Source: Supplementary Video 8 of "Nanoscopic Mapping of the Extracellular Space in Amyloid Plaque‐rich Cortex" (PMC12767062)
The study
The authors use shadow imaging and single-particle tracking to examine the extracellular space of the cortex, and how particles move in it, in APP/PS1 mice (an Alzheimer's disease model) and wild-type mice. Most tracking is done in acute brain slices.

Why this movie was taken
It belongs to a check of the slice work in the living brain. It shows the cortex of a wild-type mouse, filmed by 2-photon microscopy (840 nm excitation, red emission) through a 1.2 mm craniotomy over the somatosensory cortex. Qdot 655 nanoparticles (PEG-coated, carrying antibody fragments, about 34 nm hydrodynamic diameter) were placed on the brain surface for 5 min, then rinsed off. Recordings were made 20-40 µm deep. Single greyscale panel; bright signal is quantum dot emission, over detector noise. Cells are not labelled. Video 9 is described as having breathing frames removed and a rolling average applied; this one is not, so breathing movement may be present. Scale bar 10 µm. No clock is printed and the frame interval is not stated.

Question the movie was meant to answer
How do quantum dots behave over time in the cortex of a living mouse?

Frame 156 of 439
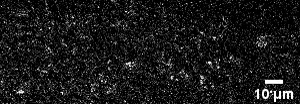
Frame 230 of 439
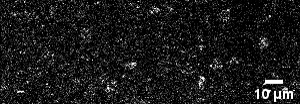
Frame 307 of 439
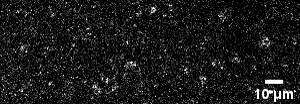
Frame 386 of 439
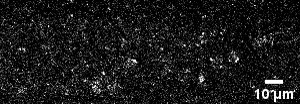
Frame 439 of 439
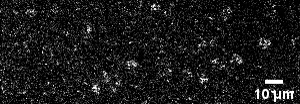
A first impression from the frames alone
A compact point source emerges and stays for the rest of the movie. Seen: a bright spot roughly 1-1.5 µm wide is clear at the same place in the sampled resting frames 288, 307, 313, 326, 338, 351, 363, 376, 388, 413, 426 and 439, with weaker signs from about frame 238. It is not convincing in most earlier samples. It creeps by about 1.5 µm or more in much the same direction as the mid-field cluster. The notes do not mention it. Inference: this is the best candidate for one dot or a tight aggregate held in tissue. It also shows that the optics can give a small spot at this depth, so the 5-7 µm patches nearby are not simply the normal blur of a point. Its late appearance could be arrival and capture of a dot, or slow focus drift bringing a held dot into view.

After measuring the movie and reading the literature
Late-appearing bright dot had dim signal earlier
A small bright dot that seems to appear halfway through a movie of a living mouse brain already has weak signal at its place from the first frames and then about doubles in brightness, for a reason the movie cannot settle, so the first arrival of a particle is not shown.

What could not be tested comes first: the recording has no depth information and no dot-free control, so neither focus drift nor the identity of the spot can be proved. The Fig S9 image would not open.

The first reader saw a small bright spot appear around frame 238 and stay. The spot is real: about 1.1 µm wide, 12 µm above the mid-field cluster, lasting to the end. Its late appearance from an empty place is not supported. With breathing frames removed, I found the spot on half the frames of each time bin and measured it on the other half. The site was brighter than the typical place in 20 of 20 bins, including all five bins of frames 1-110. Single frames are noisy enough to hide such a dim spot.

This has limits. Before frame 221 the spot does not stand out from other real structures: it ranks between the 77th and 96th percentile, and passes the 95th in only 7 of 20 bins overall. In Video 9, the same recording processed, it is seen in all twelve parts by eye but passes a fair 95th percentile in none. Around frames 133-176 it is faint and a neighbour takes over the fit. So early signal at the site is shown; that it is one continuous emitter is inferred.

What changes is brightness, about twofold around frames 265-319. A landing dot should give a step. Simulated clean steps are usually recognised as steps; the data are not. Gradual sharpening is absent too, since width is constant.

Two causes remain. Focus drift is my best guess, at about 55%: the field steadily loses resemblance to itself, compact spots both fade and brighten, and axial shifts are known to alter small structures this way (PMC7318612). Against it, larger patches only brighten: of those picked in the first quarter, 5 of 9 rise and none fall; in the last, 9 of 11 rise and none fall. That suits gain of label as well, which I put at about 25%.

The spot moves right with the cluster, but after frame 220 it moves down while the field moves up. Neighbouring puncta on a tilted structure could explain this; so could one emitter creeping 2-3 µm.

The reader's optical remark stands: a compact spot is resolvable here, so the larger patches are not simply a blurred point. Whether this one is a quantum dot is open: it has no dark periods late on, unlike a single blinking dot, and red lipofuscin-like puncta occur in young mouse cortex. The paper reports restricted motion in vivo and immobile dots in slices, not this event. Nothing new is established.

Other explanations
The readings overlap and do not sum to one.
1. Gain of label at a site already carrying signal (more dots, aggregate, uptake): about 25%. For: one-way brightening of patches. Against: no clean step, compact spots in the field fade as well as brighten.
2. First arrival and capture at an empty site near frames 238-288: about 5%; signal at the site earlier. It survives only if the early signal belongs to a neighbour.
3. Several puncta on a tilted or curved structure: about 40%, compatible with drift. For: two puncta at 133-154, a tail at 331-374, motion against the field. Not separable from one emitter creeping 2-3 µm.
4. Detector defect or pure noise: under 1%; the spot moves and held-out frames reproduce it.
5. Autofluorescent granule rather than quantum dot: about 40%, open, concerns identity not timing. Red puncta exist in young mouse cortex (PMC10624656). No dot-free in vivo control is listed. The aperture never falls to zero or below in frames 287-439, unlike one blinking dot, but frame time and averaging are unknown.

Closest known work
Nearest: PMC7318612 (passages opened): axial shifts of several microns in two-photon imaging of mouse cortex change apparent intensity of small structures. Same kind of brightness change; differs in awake mice, synaptic reporter and measured z.
PMC12767062 (source, opened): restricted motion in vivo, immobile dots in slices.
PMC4793083 (passages opened): single dots blink, aggregate trace shown, immobile dots seen; imaged in slices.
PMC10624656 (passages opened): lipofuscin-like red puncta in young mouse cortex; confocal, fixed tissue.
PMC10242443: search result only, not opened.
Left as new: nothing established.

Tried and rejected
Detector defect (spot moves). Pure noise (held-out frames). Clean single step. Gradual sharpening (no width trend). Breathing frames as a second focal plane: no spot at the rest position, but the field is deformed, so uninformative. My own hand-picked brightening list in a check used late templates and was biased; replaced by picks from each quarter, which weakened the drift reading. A check's '95%' threshold was mislabelled and is withdrawn. A check's sigma lines used the wrong column; redone in a check. A check failed and a check ran out of memory; redone in checks. Direct test of axial drift and a dot-free control cannot be run.

